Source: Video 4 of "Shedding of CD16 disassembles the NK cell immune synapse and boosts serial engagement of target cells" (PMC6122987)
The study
NK cells recognise antibody-coated target cells through CD16, which can be cut from the NK cell surface by the protease ADAM17. The authors film NK cells meeting target cells and test what this cleavage does to the encounters.

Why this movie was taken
It is the drug-treated member of a pair (Video 3 appears to be the untreated one). Primary human NK cells (blue) were put with Daudi B-lymphoma cells (green) coated with the anti-CD20 antibody rituximab, in the presence of TAPI-0 (1 µM), an ADAM17 inhibitor. Live cells carry loaded dyes; red is a dead-cell stain (ToPro-3), and yellow marks cells beginning to die. Fluorescence is overlaid on brightfield. The single panel appears to be one small microwell, 50 × 50 µm. One image every 3 min for about 8 h; printed clock in h:min, 00:00 to 07:57. The scale bar has no printed value; it is 20 µm in the matching figure.

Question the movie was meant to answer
With the inhibitor present, how do the NK cell and the target cells behave towards each other over time, and what becomes of each cell?

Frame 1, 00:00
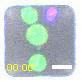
Three rituximab-coated Daudi cells share a microwell with what appears to be a single NK cell, and killing of the targets has not visibly begun. Rituximab binds CD20 on the B-lymphoma surface and displays its Fc tails; CD16 on an NK cell binds these and signals through ITAM-bearing adaptor chains. From other work, this drives actin-dependent adhesion, polarisation of lytic granules, and release of perforin and granzymes into the synapse. Activation also switches on ADAM17, which clips CD16 from the surface. In related work with anti-CD20 antibodies, losing CD16 helped NK cells let go and move on, and TAPI-0 reduced detachment (PMC8008054). So the movie asks whether an NK cell that keeps its CD16 detaches from its targets or stays attached, and what this means for each cell's survival.

All three Daudi cells are round, retain their live dye evenly and show no clear dead-cell stain, so their membranes are probably intact. Two lie almost touching; the third is apart. The NK cell sits close to this pair, without a clear synapse. A compact ToPro-3-like signal lies over its brightest part. The untreated NK cell in Video 3 starts with a similar, weaker core, yet keeps its dye and crawls for hours, so the signal is more likely spillover from bright NK dye or harmless low staining than lethal damage.

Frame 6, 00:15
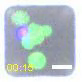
The NK cell is alive and motile. It crosses to the touching pair, reaching the smaller Daudi cell by about 00:06 and pushing between the two by 00:09 to 00:12, where CD16 can bind rituximab on both. The ToPro-3-like core travels with it, as expected if the signal belongs to the labelled NK cell; a separate dead cell left on the well floor is now unlikely, and lethal damage is hard to square with this movement.

Within minutes of contact, the larger Daudi cell loses its round outline and pushes out broad lobes, including on the side away from the NK cell. It keeps its live dye and shows no clear dead-cell stain. Such blebbing probably reflects an early lytic hit, with perforin-driven calcium entry and cortical contraction, although granule release is not visible here. The untouched Daudi cell stays round. The NK cell remains against the lobed target, too early to judge detachment.

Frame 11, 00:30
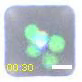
The NK cell now engages all its targets without letting go of the first. It stays pressed against the lobed Daudi cell while the group turns and shifts around it. By about 00:18 it also reaches the previously untouched, round Daudi cell, which is then drawn into the cluster. Unclipped CD16 bound to rituximab, reinforced by integrins, would explain such a tether, but 15 minutes of attachment is too short to credit TAPI-0.

The lobed target does not round up again. By 00:30 dye-filled bodies surround the NK cell, more than the three Daudi cells counted at first; the smaller ones are probably large blebs of the damaged target, though a hidden extra cell is possible. The other targets look mostly rounded and dim and brighten reversibly, which fits movement in depth rather than dye leaking out.

A faint yellowish tint over the lobed target at 00:24 to 00:27 may be early ToPro-3 entry, but it is not sustained enough to call death. The NK cell's own ToPro-3-like signal still travels with it, and it remains motile.

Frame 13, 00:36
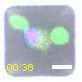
The first target is probably now losing its membrane barrier, about 25 minutes after the NK cell reached it. By 00:33 the Daudi material against the NK cell carries a patchy yellow-orange tint, and by 00:36 it is a dim, ragged remnant with some tint left. Live dye leaking out while ToPro-3 enters would fit perforin damage overtaking membrane repair. Movement out of focus could also dim it, but would not explain the tint. The tint is still weak, so I would call this cell dying rather than dead.

The other two Daudi cells remain bright, which supports the earlier count of three, with the extra bodies being blebs of the damaged cell. One stays round; the other is now elongated, its tapered end touching the NK cell. It may be stretched by an adhesive tether or crawling itself.

The NK cell keeps its dye and its ToPro-3-like spot, and has not released the dying target.

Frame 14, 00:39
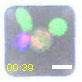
The first Daudi target has now lost its membrane barrier: within 3 minutes the ragged remnant has become a pale, rounded body, about as wide as the intact round neighbour, with little live dye left and clear ToPro-3 staining. I would now call it dead, roughly half an hour after first contact. The earlier remark that it does not round up again no longer holds, but this rounding probably reflects osmotic swelling after the cortex failed, not recovery. ToPro-3 is strongest on the side toward the NK cell; this may mark where the nucleus lies, so it does not locate the perforin hit.

The NK cell has shifted off the corpse, reducing a broad overlap to contact along one edge, where its ToPro-3-like spot now sits. It has loosened but not detached, perhaps because uncleaved CD16 still holds rituximab there. It also touches the elongated Daudi cell, which, like the round one, keeps its dye and shows no clear ToPro-3.

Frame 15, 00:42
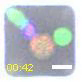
ToPro-3 is still entering the dead Daudi target while the NK cell turns toward a second target. The stain now covers most of the corpse, where at 00:39 it was patchy and stronger on the NK side, but a good part of the live dye remains, so the barrier has failed and the exchange of dyes is incomplete. That spread weakens my suggestion that the one-sided stain marked the nucleus; it more likely showed dye entry still under way.

The NK cell has moved around the corpse and now sits between it and the elongated Daudi cell. NK dye overlaps that Daudi cell's near end, so the contact has probably broadened, with part of the NK cell lying over or under it; movement between colour exposures could exaggerate this. The cell remains elongated and keeps its dye, so no lethal hit shows yet.

The NK cell still touches the corpse's edge, so it engages a new target without clear release of the old one, as retained CD16 would allow. The round Daudi cell looks intact.

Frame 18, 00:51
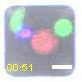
The corpse is still filling with ToPro-3 as its last live dye leaks out. The yellow-orange tint gives way to patchy ToPro-3 by 00:45 and to strong, nearly even staining by 00:51. The dye is probably still binding newly exposed nucleic acid. The dead cell is now wider than the round Daudi cell, with a faint fringe, as a swollen, leaky cell might be.

The NK cell keeps hold of both partners, its edge meeting the corpse while its other side overlaps the elongated Daudi cell. That target swings about the contact as the NK cell shifts, so the junction bears load, probably through CD16–rituximab bonds and integrins. About 15 minutes into this contact, the target shows neither ToPro-3 nor the lobes the first one formed within minutes. Its paler far end may lie out of focus. A slower or weaker second hit is possible. The round Daudi cell remains intact.

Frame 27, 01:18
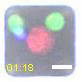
The NK cell keeps bridging the dead Daudi cell and its second target and has not clearly released either. Around 01:00 to 01:06 it stretches between them with a narrow end at the corpse. It then shortens, and that junction thins at times, but they are touching again at 01:18. Uncleaved CD16 on rituximab would explain such lasting attachment, but it is not proof: the untreated NK cell in Video 3 stays with its first, living target for about two hours, so a long contact with a live target is not peculiar to TAPI-0. Its hold on the corpse is the more telling part.

The second target meets the NK cell nearly end to end through 01:09, then shortens and rounds somewhat as their dyes overlap more by 01:18. The NK cell may be pulling it closer or sliding over it; tilting in depth could also contribute. After about 40 minutes of contact it keeps its live dye without clear ToPro-3, having outlasted the first target, which supports a slower, weaker or absent lethal hit.

The corpse's ToPro-3 deepens slightly without further obvious swelling. The NK cell's own spot fades within the overlap, possibly masked. The round Daudi cell drifts but stays intact.

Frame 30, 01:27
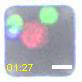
The NK cell keeps its grip on the second Daudi target and pivots partway around it, shifting about 6 µm from the corpse-facing side toward the well wall while staying at the same end of the target. The target stays almost in place while its outline goes from oval to nearly round. Relaxing tension as the NK cell repositions would explain this, as would tilting in depth. It still holds its live dye without clear ToPro-3 almost 50 minutes into contact, so any lethal hit has not yet breached its membrane.

The corpse follows toward the pair and still meets the NK cell, but only along a narrow edge. A remaining CD16–rituximab tether could have towed it. However, the round Daudi cell, which touches the corpse by 01:24, shifts the same way by 01:27, so drift or a push from this neighbour is also possible.

The bright dye overlap stays with the NK cell as it moves. It probably reflects stacked cells, though target membrane taken up by the NK cell is possible. The round Daudi cell remains intact.

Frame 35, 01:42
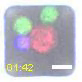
The NK cell slides off the body of its second Daudi target but keeps hold of its edge, so the contact narrows without clear release. The bright dye overlap shrinks at 01:30 and is mostly gone by 01:33, which supports stacked cells and weakens my suggestion that the NK cell had taken up target membrane. Between 01:39 and 01:42 the NK cell, this target and the corpse all move about 4 to 6 µm off the well wall together, while the round Daudi cell moves less. Adhesion within the trio, through CD16–rituximab bonds or integrins, could keep them together, but the corpse's equal share of the movement means that flow or drift could carry them all. After about an hour of contact, the target is round, holds its live dye and shows no sustained ToPro-3.

The NK cell also remains beside the corpse, with a short signal bridge between them at 01:39. Its ToPro-3-like signal reappears as the overlap clears, fitting earlier masking, but now looks broader. Corpse material or spillover could contribute; the cell retains its dye, so there is no good sign of NK damage.

The round Daudi cell dims and recovers, probably moving in depth.

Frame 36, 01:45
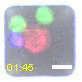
The trio swings back to the nearby well wall, undoing the shift of the previous three minutes. The NK cell, its second Daudi target and the corpse move by about 5, 4 and 5 µm and end close to where they were at 01:39, with their spacing almost unchanged, while the well stays put. The round Daudi cell, which does not touch the NK cell, moves the same way by about 3 µm. A movement out and back that even a cell not touching the NK cell partly shares looks more like flow or drift than crawling or pulling by the NK cell. The trio's near-constant spacing would fit adhesion, but does not test the strength of any CD16–rituximab bond.

The corpse still meets both the NK cell and the second target, and neither contact is visibly released.

The NK cell still holds the edge of the second target, which keeps its round shape and live dye. The NK cell's broad ToPro-3-like signal persists on its corpse-facing side alongside its own dye, so its source remains unresolved.

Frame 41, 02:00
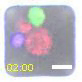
The NK cell's second Daudi target has died, about 75 minutes after their contact was first seen. It still holds its dye at 01:48, but by 01:51 the dye is gone and a faint ToPro-3 patch lies in its place, so its membrane failed within about 3 minutes. ToPro-3 then strengthens in a compact body with a pale fringe, probably a nucleus inside an emptied cell.

This makes an absent hit unlikely, though death from another cause cannot be excluded. The delay, with no early lobes, could reflect late granule release or slower granzyme- or death-receptor-driven apoptosis ending in rupture. In related work with anti-CD20-coated targets, killing took from 12 minutes to almost 3 hours, and some NK cells killed a second target without first leaving the previous one (PMC8008054), as happens here.

The NK cell stays almost in place beside both dead targets, without clear release, as retained CD16 would allow. It is now rounder, and its ToPro-3-like signal sits more centrally, which makes spillover from the corpse less likely. It does not show NK damage, since the NK dye remains and the healthy untreated NK cell in Video 3 has a similar core early on.

The last Daudi cell drifts against the two dead cells but looks intact.

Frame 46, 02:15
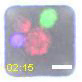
The NK cell has come to rest among its two dead targets and makes no visible move toward the last living one. It stays round and almost in place, its edge still on the large corpse and close to the second, in contrast to its crossing of the well in the first minutes. Uncleaved CD16 holding rituximab on the corpses could anchor it this way. A cell that is exhausted would look similar. Its central ToPro-3-like signal persists and its dye is retained, so I would not call it dying.

The last Daudi cell shifts slowly, then moves about 5 µm between 02:12 and 02:15, leaving the second corpse's side but remaining at the large corpse's edge. The other cells hardly move, so shared drift does not explain this; it may be crawling or rolling free. It keeps its live dye without ToPro-3, and no direct NK contact is visible, which probably explains its survival over this interval.

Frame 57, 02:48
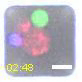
The NK cell stays on the large corpse for another half hour and still does not go after the last living Daudi cell. It is not inert, though: it changes from nearly round to slightly oval while its edge stays against the corpse. Lasting CD16–rituximab bonds would hold it this way, but a spent cell could behave similarly. Its ToPro-3-like signal, central at 02:15, lies mostly on the corpse-facing side by 02:48. This weakens my use of the central position against spillover and makes corpse material or overlap plausible again. Its own dye persists, so it is not visibly dying.

The last Daudi cell lingers at the large corpse's edge until about 02:45, then moves about 4 µm, roughly a third of its diameter, in three minutes, back to the second corpse. The other cells barely shift, so crawling or rolling fits better than drift. It remains round, keeps its dye and shows no clear ToPro-3. The corpses now separate it from the NK cell, so no synapse can form while it stays there.

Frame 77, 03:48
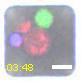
The NK cell stays docked on the large corpse for another hour, now some three hours after that target died, and never approaches the last living Daudi cell. It shifts between oval and round without travelling, so it is probably alive but anchored or spent. Such a long hold on a dead cell is what uncleaved CD16 still gripping rituximab would produce, though exhaustion or crowding against the nearby wall could do the same. Its ToPro-3-like signal varies and by 03:48 is spread more evenly through the cell, so corpse overlap alone no longer explains it well. It has not built up to the level seen in the corpses and the NK dye persists, so I would not call death.

The last Daudi cell shifts back and forth by a few micrometres along the large corpse's edge, probably rolling or crawling. It keeps its live dye and round shape, and still has no visible NK contact. The corpses keep their patchy ToPro-3 with little further change, as expected once leakage and dye binding are largely complete.

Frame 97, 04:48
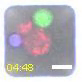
The group has settled into a standstill: the NK cell rests against the large corpse's pale fringe for another hour, now about four hours after that target died, and makes no move toward the last living Daudi cell. It stays nearly round and almost in place, with less shape change than before, so it looks resting or spent rather than actively probing. Uncleaved CD16 on rituximab could still hold it there, but a cell that has simply stopped crawling would look the same, so this hour adds duration without showing that the bond is load-bearing.

The NK cell's ToPro-3-like signal varies and is weaker at 04:48 than at 03:48, while its own dye persists. Nucleic acid staining after membrane failure should build up, so progressive NK death becomes less likely.

The last Daudi cell stays round and bright at the large corpse's edge, shifting only slightly, still without visible NK contact. The corpses' staining is essentially stable.

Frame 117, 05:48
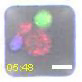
The NK cell becomes active again after its long rest, which argues against my view that it was spent. It stays round until about 05:18, then becomes oval, and by 05:48 it is clearly elongated, with its narrower end pointing toward the second corpse and its flank still along the large one. This probably reflects renewed actin-driven polarisation, perhaps probing or pulling against corpse material where uncleaved CD16 still meets rituximab. It shifts only about 2 µm, so it changes shape without letting go. Its ToPro-3-like signal now lies toward the corpses while the opposite end keeps clear NK dye, which fits overlap or attached corpse material better than NK death.

The last Daudi cell stays round and bright, with no visible NK contact. A faint yellowish tint recurs on its far edge from about 05:18 onward. This could be early ToPro-3 entry, but it is too weak and local to call dying. The corpses change little.

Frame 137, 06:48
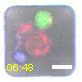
The NK cell finally pulls its body away from the dead targets, but stays on a leash. It draws out into a dumbbell by 06:09 and rounds up by 06:18, then swings out to the near well wall around 06:36 to 06:39 and back off it, ending about 10 µm from its 05:48 position. From about 06:36 the body keeps roughly 12 to 14 µm from one point beside the second corpse, joined to it by a strand that carries NK dye and the ToPro-3-like signal. Active crawling against a stuck rear would do this, with uncleaved CD16 on rituximab, or integrins, as the likely anchor. The strand is clear to about 06:36 and faint by 06:42 to 06:48, so I cannot tell whether it is still continuous.

The moving body now shows clear NK dye without obvious ToPro-3-like signal, so it is not damaged. The signal that remains lies in the strand and meets ToPro-3 from the second corpse, so by now it probably includes corpse material stuck to the NK cell's rear.

The last Daudi cell stays round and bright, but its far-edge tint is now more distinct. With no visible NK contact, this could be local damage or adhering debris, not yet death.

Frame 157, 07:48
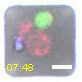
The NK cell fails to get free: it swings about its anchor beside the second corpse, then comes back to it. Its body is at the well wall at 06:57 to 07:00, off it again at 07:03, and back against it at 07:06 to 07:12, never much more than about 14 µm from the anchor. Meanwhile the strand left behind gathers into a compact spot at the corpses, with a thin process from the NK cell reaching toward it. By 07:18 the cell lies beside the corpses again, and the gap to the spot closes by 07:27. A retracting tether could have reeled it in, perhaps held by uncleaved CD16 on rituximab or by integrins, though it may have crawled back.

At 07:09 the ToPro-3-like signal sits in that spot, apart from the NK body, which favours attached corpse material over NK damage. The NK cell keeps its dye but looks smaller and more compact at 07:48, perhaps from contraction or tilting; early decline is possible.

The last Daudi cell keeps its live dye. Its edge tint persists without spreading steadily, so it still survives without visible NK contact.

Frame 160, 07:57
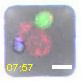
The NK cell ends the movie alive and still docked beside its two dead targets, more than seven hours after its first contact. It broadens by 07:51, narrows at 07:54 and broadens again by 07:57, all without leaving its anchor. This reversible shape change suggests a working cortex, or tilting in depth, so the compact form at 07:48 was not a sign of decline. The ToPro-3-like signal sits at the end nearest the second corpse, with a darker line between it and the NK-dyed body at 07:57. That again favours attached corpse material over damage to the NK cell itself.

The last Daudi cell keeps its live dye, and its edge tint does not spread, so it outlives the recording without visible late NK contact.

Two of three targets thus died in this NK cell's grip, and it never lastingly left them. The untreated NK cell in Video 3 behaved differently: it left its dead target about a quarter of an hour after that cell took up ToPro-3, travelled across the well, and ended touching no target. Retained CD16 gripping rituximab would explain the contrast, but one well of each cannot establish it.

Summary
The NK cell probably uses CD16 to grip rituximab on Daudi cells, and two targets die while it holds them. Activated ADAM17 would normally clip CD16, and TAPI-0 should prevent this. The NK cell reaches the first targets by 00:06 to 00:12 and touches the third at about 00:18. One target pushes out lobes within minutes, then loses live dye and takes up ToPro-3 from 00:39 to about 00:51, probably through perforin damage. The NK cell loosens but stays at the corpse's edge while holding a second target, at times bridging the two. That target keeps its dye until 01:48, then loses its membrane barrier by 01:51. The NK cell rests against the corpses for hours and polarises again from about 05:18. From about 06:09 it pulls its body away on a strand and swings about a fixed point beside the second corpse, within about 14 µm. It is back beside the corpses by 07:27 and ends the movie with its dye retained. The third Daudi cell also keeps its dye to 07:57.

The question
The movie answers this partly. Two of three targets died in contact with one NK cell, which stayed with the corpses until the end, apart from a tethered excursion between about 06:09 and 07:27. The frames at 00:42 (first corpse, second target held), 01:45 and 02:00 (before and after the second death), 03:48 and 07:57 show this best. The NK cell survives; its early ToPro-3-like core also appears in the healthy untreated NK cell, and the late signal is probably corpse material. The third target survived with a small edge tint.

In the untreated movie (Video 3), the NK cell also stayed with its first living target for about two hours. But it left its dead target about a quarter of an hour after ToPro-3 entry, crossed the well and ended touching no target. The contrast therefore lies in release after death, not in long contact as such. Related work reports less detachment and serial killing with TAPI-0, and also cites non-cleavable CD16 that did not affect detachment from adherent targets (PMC8008054). CD16 is not imaged here, so integrins, exhaustion or crowding remain possible, and one well of each treatment cannot settle it.

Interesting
1. The two targets died differently: one lobed early and swelled, while the other stayed smooth for over an hour and left a compact stained body. The second hit may have been weaker or driven by death receptors; in adherent cancer cells, Fas ligand killing was slow and granule killing rapid (PMC5216932). The difference is clear, the mechanism a guess. Granzyme B and caspase-8 reporters in the targets could separate these routes.

2. Failing to let go did not prevent a second death, because the NK cell held the next target before leaving the first. Killing without prior detachment is reported elsewhere (PMC8008054). Later it pulled away but returned as its strand shortened. I am moderately confident of the tether, less of the pull. Membrane-labelled NK cells filmed faster, with CD16 or LFA-1 blocked after killing, would test this.

3. The survivor was probably touched early, since the NK cell reached all three targets by 00:30, so lack of contact explains only its later survival. Brief contact may be sublethal, and its edge tint, present from about 05:15, could be local damage or debris. Confidence is low because identities blur in the cluster. Individually labelled targets with calcium and membrane-repair reporters would help.

